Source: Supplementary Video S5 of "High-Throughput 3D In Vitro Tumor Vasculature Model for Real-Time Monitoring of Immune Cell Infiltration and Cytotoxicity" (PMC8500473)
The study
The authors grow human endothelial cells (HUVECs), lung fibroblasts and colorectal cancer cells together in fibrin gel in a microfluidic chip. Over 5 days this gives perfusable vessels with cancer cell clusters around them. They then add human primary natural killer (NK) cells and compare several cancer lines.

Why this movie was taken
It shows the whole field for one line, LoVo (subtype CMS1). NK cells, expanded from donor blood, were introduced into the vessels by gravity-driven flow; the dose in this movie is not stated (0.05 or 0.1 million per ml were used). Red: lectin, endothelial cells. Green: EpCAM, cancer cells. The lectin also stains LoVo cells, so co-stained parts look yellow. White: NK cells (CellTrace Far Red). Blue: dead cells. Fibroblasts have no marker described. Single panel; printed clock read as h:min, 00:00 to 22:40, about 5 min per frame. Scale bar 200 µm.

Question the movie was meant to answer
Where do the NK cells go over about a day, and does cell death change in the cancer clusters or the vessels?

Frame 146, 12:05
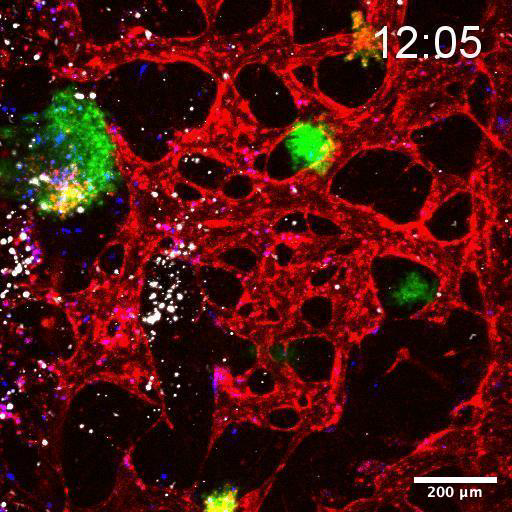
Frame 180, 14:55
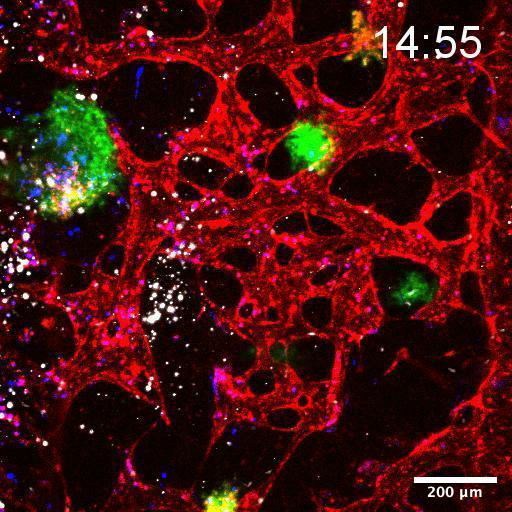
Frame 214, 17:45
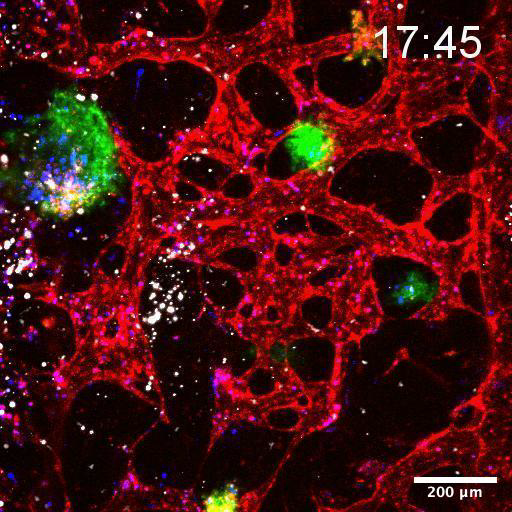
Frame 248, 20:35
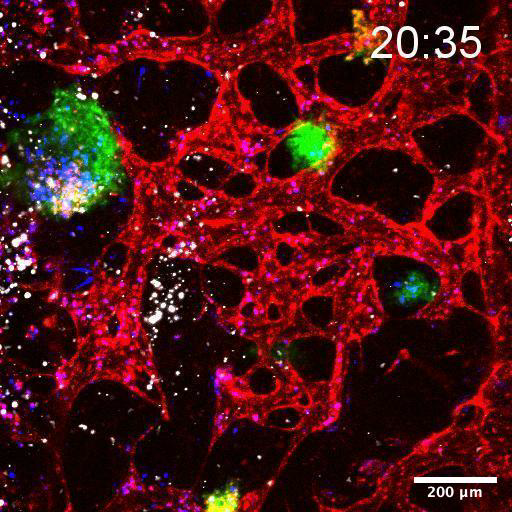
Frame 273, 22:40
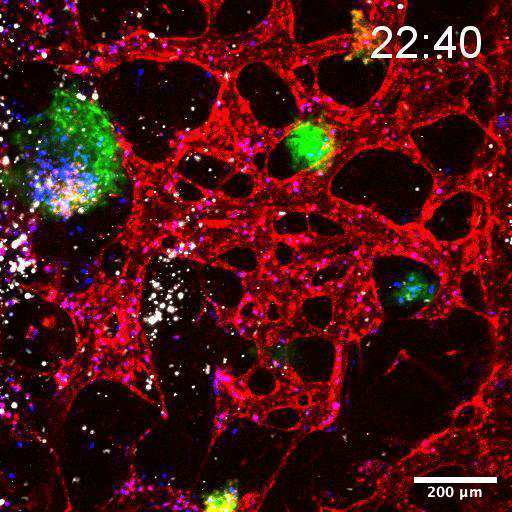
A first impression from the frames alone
Delayed, widespread rise in death over vessels that barely follows local NK contact. Seen: dead-cell spots over vessels go from roughly 45 at 04:05 to 65 at 12:05, 100 at 14:55, 130 at 17:45 and about 145 at 20:35, then level off, while the network stays continuous. By the counts in the earlier notes, only about one in five new spots had a moving NK cell close beforehand, little above chance. Known: activated NK cells can kill HUVECs and also secrete IFN-gamma and TNF. Inferred: a delayed diffusible signal, medium exhaustion or shared culture stress fits a scattered rise at least as well as contact killing. The authors' HT29 and SW48 movies showed no such rise, though settings may differ.

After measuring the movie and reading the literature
Dead cells triple over vessels, cause untested
In one colon-cancer chip movie, dead-cell spots over the blood vessels roughly triple from about 7 hours onward, and 85 of 143 tracked new spots had no visible killer-cell touch in the two hours before, although the paper says vessel cells were barely harmed; what kills them is untested.

The test that would settle the cause, a LoVo chip without NK cells, is not in the paper and could not be run. What follows is one field.

Dead-cell spots over vessels climb from about 75-80 at 4-6.5 h to about 250 at 22.7 h, at every threshold tried, with stable imaging. The reader's curve is right in shape, though it starts nearer 7-8 h and slows rather than stops. Spots in the dark gaps are few but also triple (about 10 to 28), so the rise is field-wide and merely densest over vessels.

Most spots look like dying lectin-positive cells. In 87 of 125 events the lectin signal brightens locally; in 75 of those 87 this precedes dye entry, by a median 50 min overall. The red then fades while blue remains. That resembles rounding and late membrane failure, but no apoptosis marker exists, and 38 events show no flash.

Are NK cells the cause? Mobile NK cells touched 20 of 143 sites in the prior 15 min (14%, random vessel sites 8%) and 58 of 143 within 2 h (41% against 28%). The same measure finds tumour deaths touched in 56% of 71 cases against 27% (LoVo) and 56% of 36 against 18% (SW48), so it can detect contact. Against nearby sites the vessel excess is not significant (p 0.07), and 1-3 h before onset there is none (42.0 against 40.9%). "Barely follows local contact" therefore stands. Yet over 79 tiles about 115 um wide, death tracks NK traffic (rho 0.55; 0.36 after correction for position). This may mean a local soluble effect, NK cells coming to dying cells, or a shared dependence on vessel structure; NK presence stays raised after death.

SW48 and HT29 show no comparable rise. SW48 has fewer NK objects; HT29 has similar NK area, which speaks against NK number alone, but its blue is clipped. Line, dose and display are not separated. Fig 5B seems to hold new vessel specks in another LoVo field at 22 h (by eye).

The paper says endothelial killing was barely observed and plots only cancer death. Killing of HUVEC by activated NK cells is known in 2D. I rank this as a new case of a known kind: the rise is real, unreported and in tension with the text. NK cells are the main cause at about 50%, NK-independent stress at about 38%, and the rest is misidentified spots. A diffusible NK signal is possible, not shown.

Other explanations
1) NK-independent stress (LoVo waste, medium exhaustion, light, dye load), about 38%. For: field-wide threefold rise including gaps, late start, no NK-free control, line-specific waste would also spare HT29 and SW48. Against: partial correlation with NK traffic; no comparable rise in HT29 or SW48 over the same time.
2) Dead NK cells that lost their dye, about 5%. Against: green not raised at the site beforehand; lectin flash first.
3) Debris or dead cells settling in vessels, about 5%. For: 38 of 125 events lack the flash, some spots drift (90th percentile 8.9 px), a third do not persist. Against: gradual red rise in place.
4) Display scaling or dye build-up, about 2%. Against: stable imaging and little change of dark background (2.1 to 2.8).
5) EpCAM-low single LoVo cells or fibroblasts under the vessels in projection: cannot be excluded; LoVo also binds the lectin, fibroblasts have no marker.

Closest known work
Nearest opened: PMC3002963 (passages): IL-2 plus Hsp70-peptide activated human NK cells kill primary HUVEC in 4 h co-culture through granzyme-B apoptosis; resting NK cells do not. Same: activated NK and HUVEC, apoptosis. Different: 2D, direct contact, no vessels, tumour or delay. What is left as new: only the slow, field-wide rise over vessels in one LoVo chip with a weak contact link.
PMC8500473 (source, opened): same movie; says endothelium barely affected.
PMC11649354 (passages): HUVEC and iPSC-EC immunogenicity with PBMC; nothing on this in the passages seen.
PMC8170323, PMC12427513, PMC11703831 (search abstracts only): CAR-T cytokines activate or injure endothelium; CAR-NK soluble factors activate myeloid cells.
No paper measuring such death in an NK-tumour vessel chip was found in 7 searches of the open collection.

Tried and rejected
Display drift, focus, duplicate frames (none). Red bleed-through (red decays, blue persists). Dead NK cells as source (no raised green beforehand). Earlier touch 1-3 h before onset (42.0 vs 40.9%, no excess). A wave from the left: onset medians per x-bin 11-17 h, unordered. Spread from clusters: density falls 14.6 to 7.6 with distance, confounded with the left side. HT29 noise-scaled counts unusable because blue is clipped (noise 0.18), so its negative rests on fixed thresholds. Montage: some of 14 sampled events are unconvincing (for example row 1), so the event list holds false positives.

